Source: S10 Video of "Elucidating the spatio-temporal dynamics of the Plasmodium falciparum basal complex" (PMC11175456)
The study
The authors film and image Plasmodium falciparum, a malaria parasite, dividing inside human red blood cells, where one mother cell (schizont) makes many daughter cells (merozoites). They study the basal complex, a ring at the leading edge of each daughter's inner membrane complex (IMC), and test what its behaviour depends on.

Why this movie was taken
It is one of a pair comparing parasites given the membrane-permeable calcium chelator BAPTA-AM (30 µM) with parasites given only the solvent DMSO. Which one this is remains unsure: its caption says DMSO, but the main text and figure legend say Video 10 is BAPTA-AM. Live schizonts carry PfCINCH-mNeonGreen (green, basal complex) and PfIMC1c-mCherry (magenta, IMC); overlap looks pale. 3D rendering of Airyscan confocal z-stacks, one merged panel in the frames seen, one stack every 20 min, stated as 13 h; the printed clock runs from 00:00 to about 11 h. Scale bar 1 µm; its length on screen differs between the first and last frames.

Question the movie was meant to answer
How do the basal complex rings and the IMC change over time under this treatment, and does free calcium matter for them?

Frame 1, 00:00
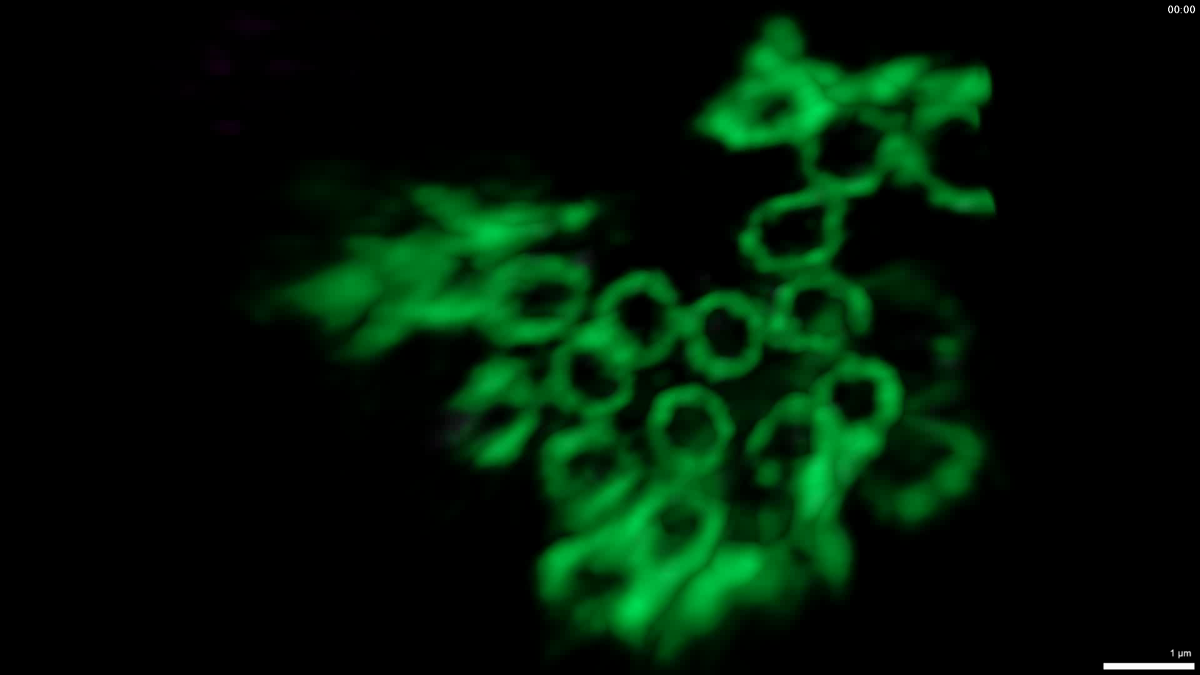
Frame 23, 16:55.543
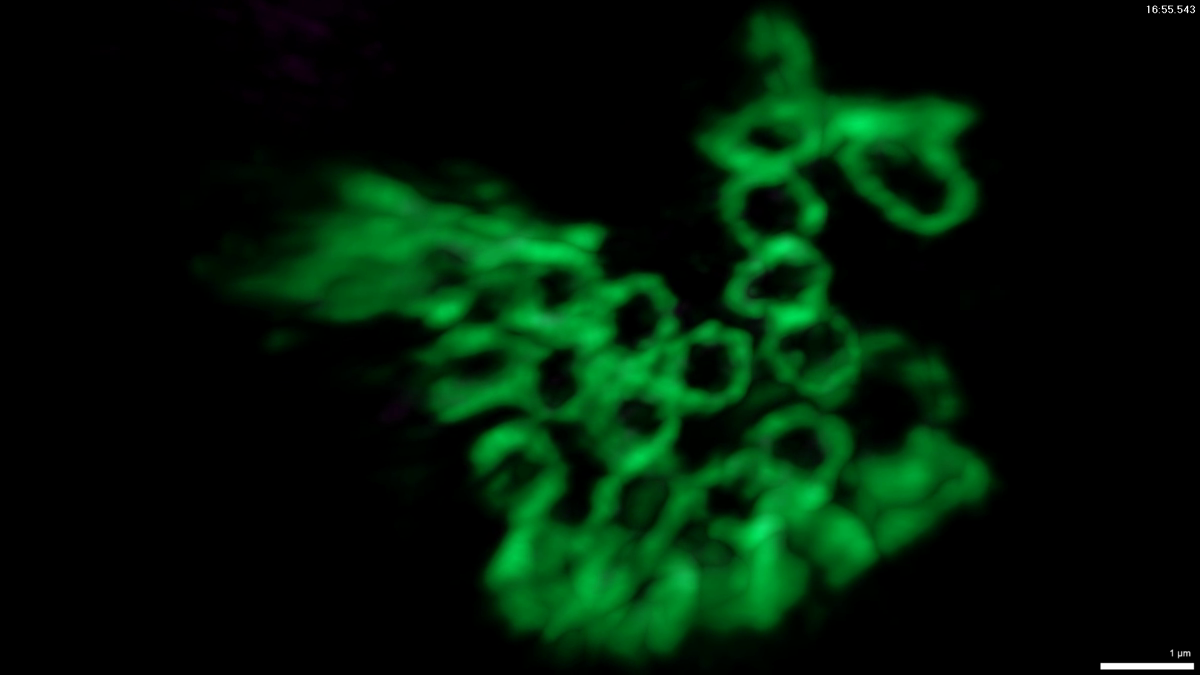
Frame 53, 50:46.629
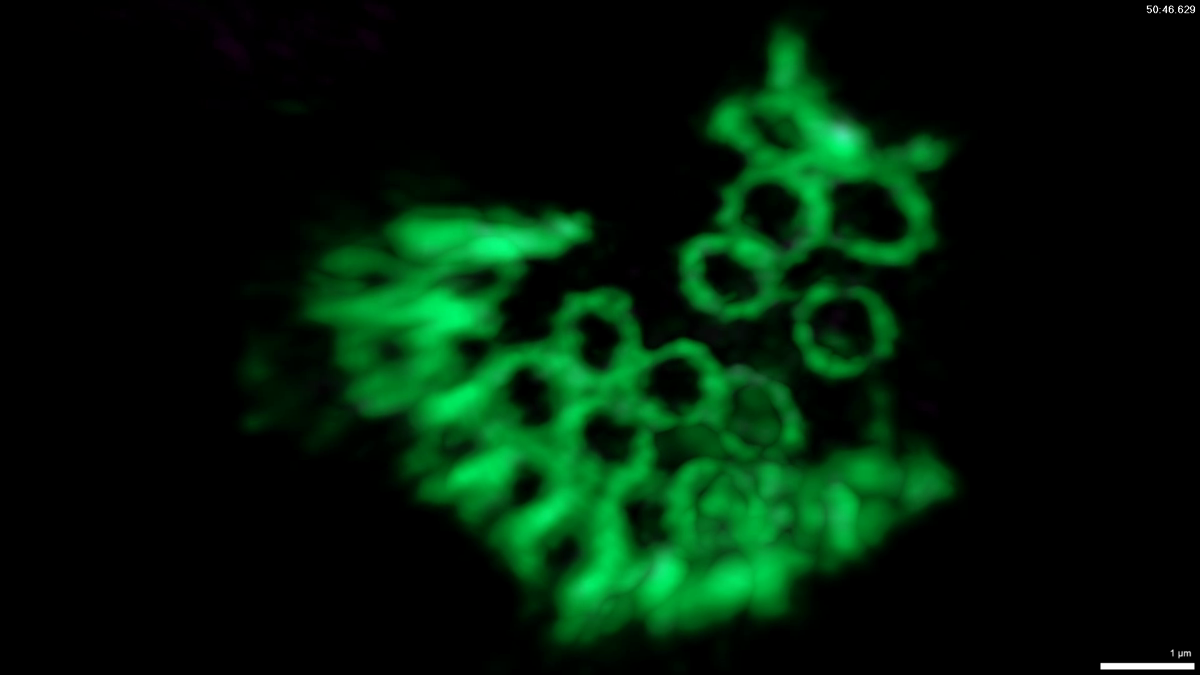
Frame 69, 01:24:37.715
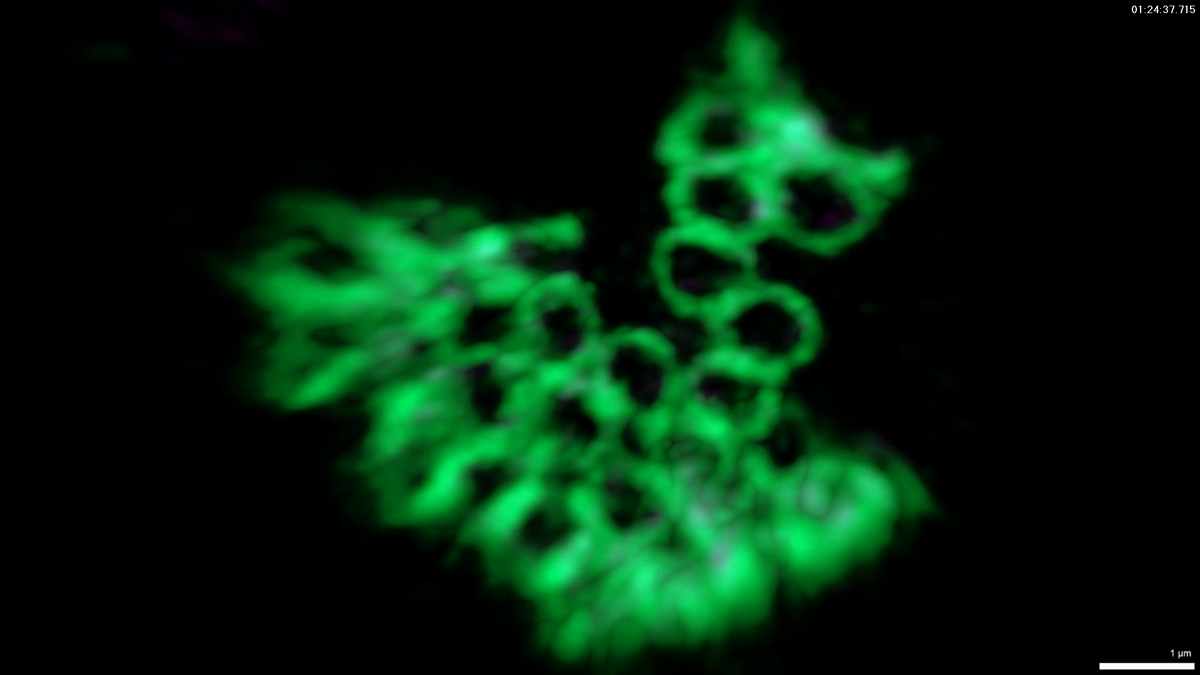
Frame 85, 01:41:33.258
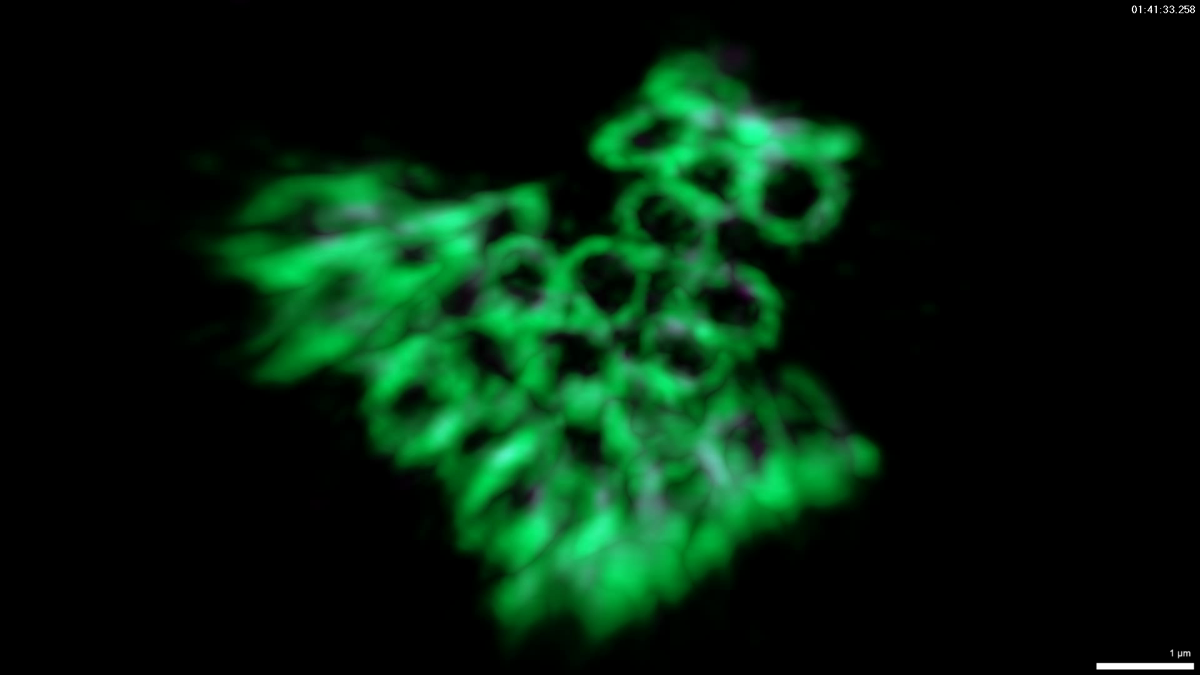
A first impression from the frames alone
Basal complexes stay open for about 11 h of printed clock although PfIMC1c builds up behind them. Seen: PfCINCH rings are complete at 00:00, PfIMC1c covers most of the schizont by 02:15, and many open rings remain at 11:00, with widths (corrected for the view's own zoom) within about a tenth of the start according to the notes. In earlier work, rings go from widest to nearly closed in about two hours, and the notes report that the paired movie closes by about 06:30. Inference: ring maintenance and alveolin loading can be uncoupled from closure. This fits BAPTA-AM better than DMSO, so the captions may be swapped. Toxicity or one damaged cell could give the same result.

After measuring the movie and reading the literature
Calcium-starved malaria parasite's division rings never close
In one filmed malaria parasite the rings that should pinch off each daughter stay open for the whole recording while the daughters' inner coat keeps growing; the paper already reports this as its calcium-chelator result, and the file caption (DMSO) contradicts the paper's own figure.

What cannot be tested comes first: the movie gives no calcium readout, viability, metadata or raw 3D stack, so cause and true diameters are out of reach, and it shows one schizont.

Each malaria daughter cell grows inside a coat, the inner membrane complex, whose leading edge carries a ring. Normally the ring widens, then closes. In this schizont (1 of 1) the rings do not close. Open lumens are visible at both ends of the movie: 17-19 detected in frames 1-54, 11-16 in frames 474-567, with rim-to-rim width 72-79 px early and 78-82 px late. PfIMC1c, absent at the start, covers 58% of the green area at printed 02:15, 80% at 03:06 and all of it later.

Three details need correcting. The scale bar cannot be used for zoom correction: within single time points it shrinks to 0.865 (here) or 0.760 (S9) of its length while the object does not, and using it makes rings appear to grow to 1.55 um. Following object scale, the view is nearly constant, apart from one poorly registered rotation. Rims then stay within a tenth, but lumens narrow about 16%, so partial contraction is not excluded. The clock is mis-stamped: 39 steps at 20 min make 13 h, as in Fig 9A.

The S9 partner shares the clock-change frames. Its detected lumens fall from 10-22 to 0-2, and green collapses to blobs. Against this, two other detectors did not show S9 narrowing, and the one kept failed on small synthetic rings. None of 5 other movies keeps an open lattice; four of those were judged by eye.

The paper settles the treatment. Fig 9A's BAPTA-AM row, 'from Video 10', shows this cell; its DMSO row shows S9, and the text agrees. The captions are almost certainly swapped (inference, 97%).

The paper also reports the finding, with ten fields per condition: closure blocked, IMC formed normally, 23% versus 84% of non-egressing parasites fully contracted, mean ring 0.47 um. Related genetic failures are published for PfPPP8 and PfCINCH. General toxicity remains possible. What is left is technical: swapped captions, a mis-stamped clock, an unreliable scale bar. The hint that this cell's rims stayed wider than average is weak.

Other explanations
(a) Caption correct, a DMSO cell that failed to close: contradicted by figure, legend, text and S9; about 2%. (b) Toxicity, phototoxicity or a dying cell: for, only 14+/-6% of BAPTA-AM parasites egress and green falls late; against, IMC1c keeps accumulating and filmed cells in the other five movies close. Washout or viability tests cannot be run; about 20%, not excluded. (c) Rendering hides narrowing: the bar is unreliable; complete closure is excluded by visible lumens, but partial narrowing is not. (d) Some late holes are gaps between rings rather than lumens: untested, because rings were not tracked and the detector confuses the two when rings are small; late spacing and hole size resemble early rings, and Fig 9A shows the same open lattice, so unlikely for all. (e) Partial contraction then arrest, the paper's population result (mean 0.47+/-0.12 um from about 1 um): compatible if its measure is nearer the lumen (0.38-0.45 um late) or if this cell is at the wide end of Fig 9F; undecided.

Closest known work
PMC11175456 (opened; source): same cell, same finding, replicated; differs in stressing partial contraction to about half. Nothing biological is left as new beyond it. PMC10317984 (opened in part): PfPPP8-deficient parasites fail to contract (0.73 to 0.60 um versus 0.96 to 0.13 um, 46 to 48 hpi); similar failure, but genetic, with loss of ring integrity. PMC6522492 (opened in part): PfCINCH-deficient parasites form organelles and IMC but aberrant rings and conjoined daughters. PMC5477499 (opened in part): Toxoplasma MyoJ and centrin 2 in basal constriction; different species. PMC4760376 (opened in part): wild-type basal complex dynamics and membrane ingression. PMC10775985 (abstract only): calcium-induced assembly of P. falciparum centrins.

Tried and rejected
Scale-bar-normalised diameters: rejected because the bar is not tied to the object; this detector also showed no clear shrinkage in S9. First scale test: no output. Chained-scale ellipse fits: biased towards preset size and failed to show S9's closure. Radial rim and lumen measure: kept for large rings only; it failed its synthetic control at 60 px and below. Reading the caption list again returned only a fragment.

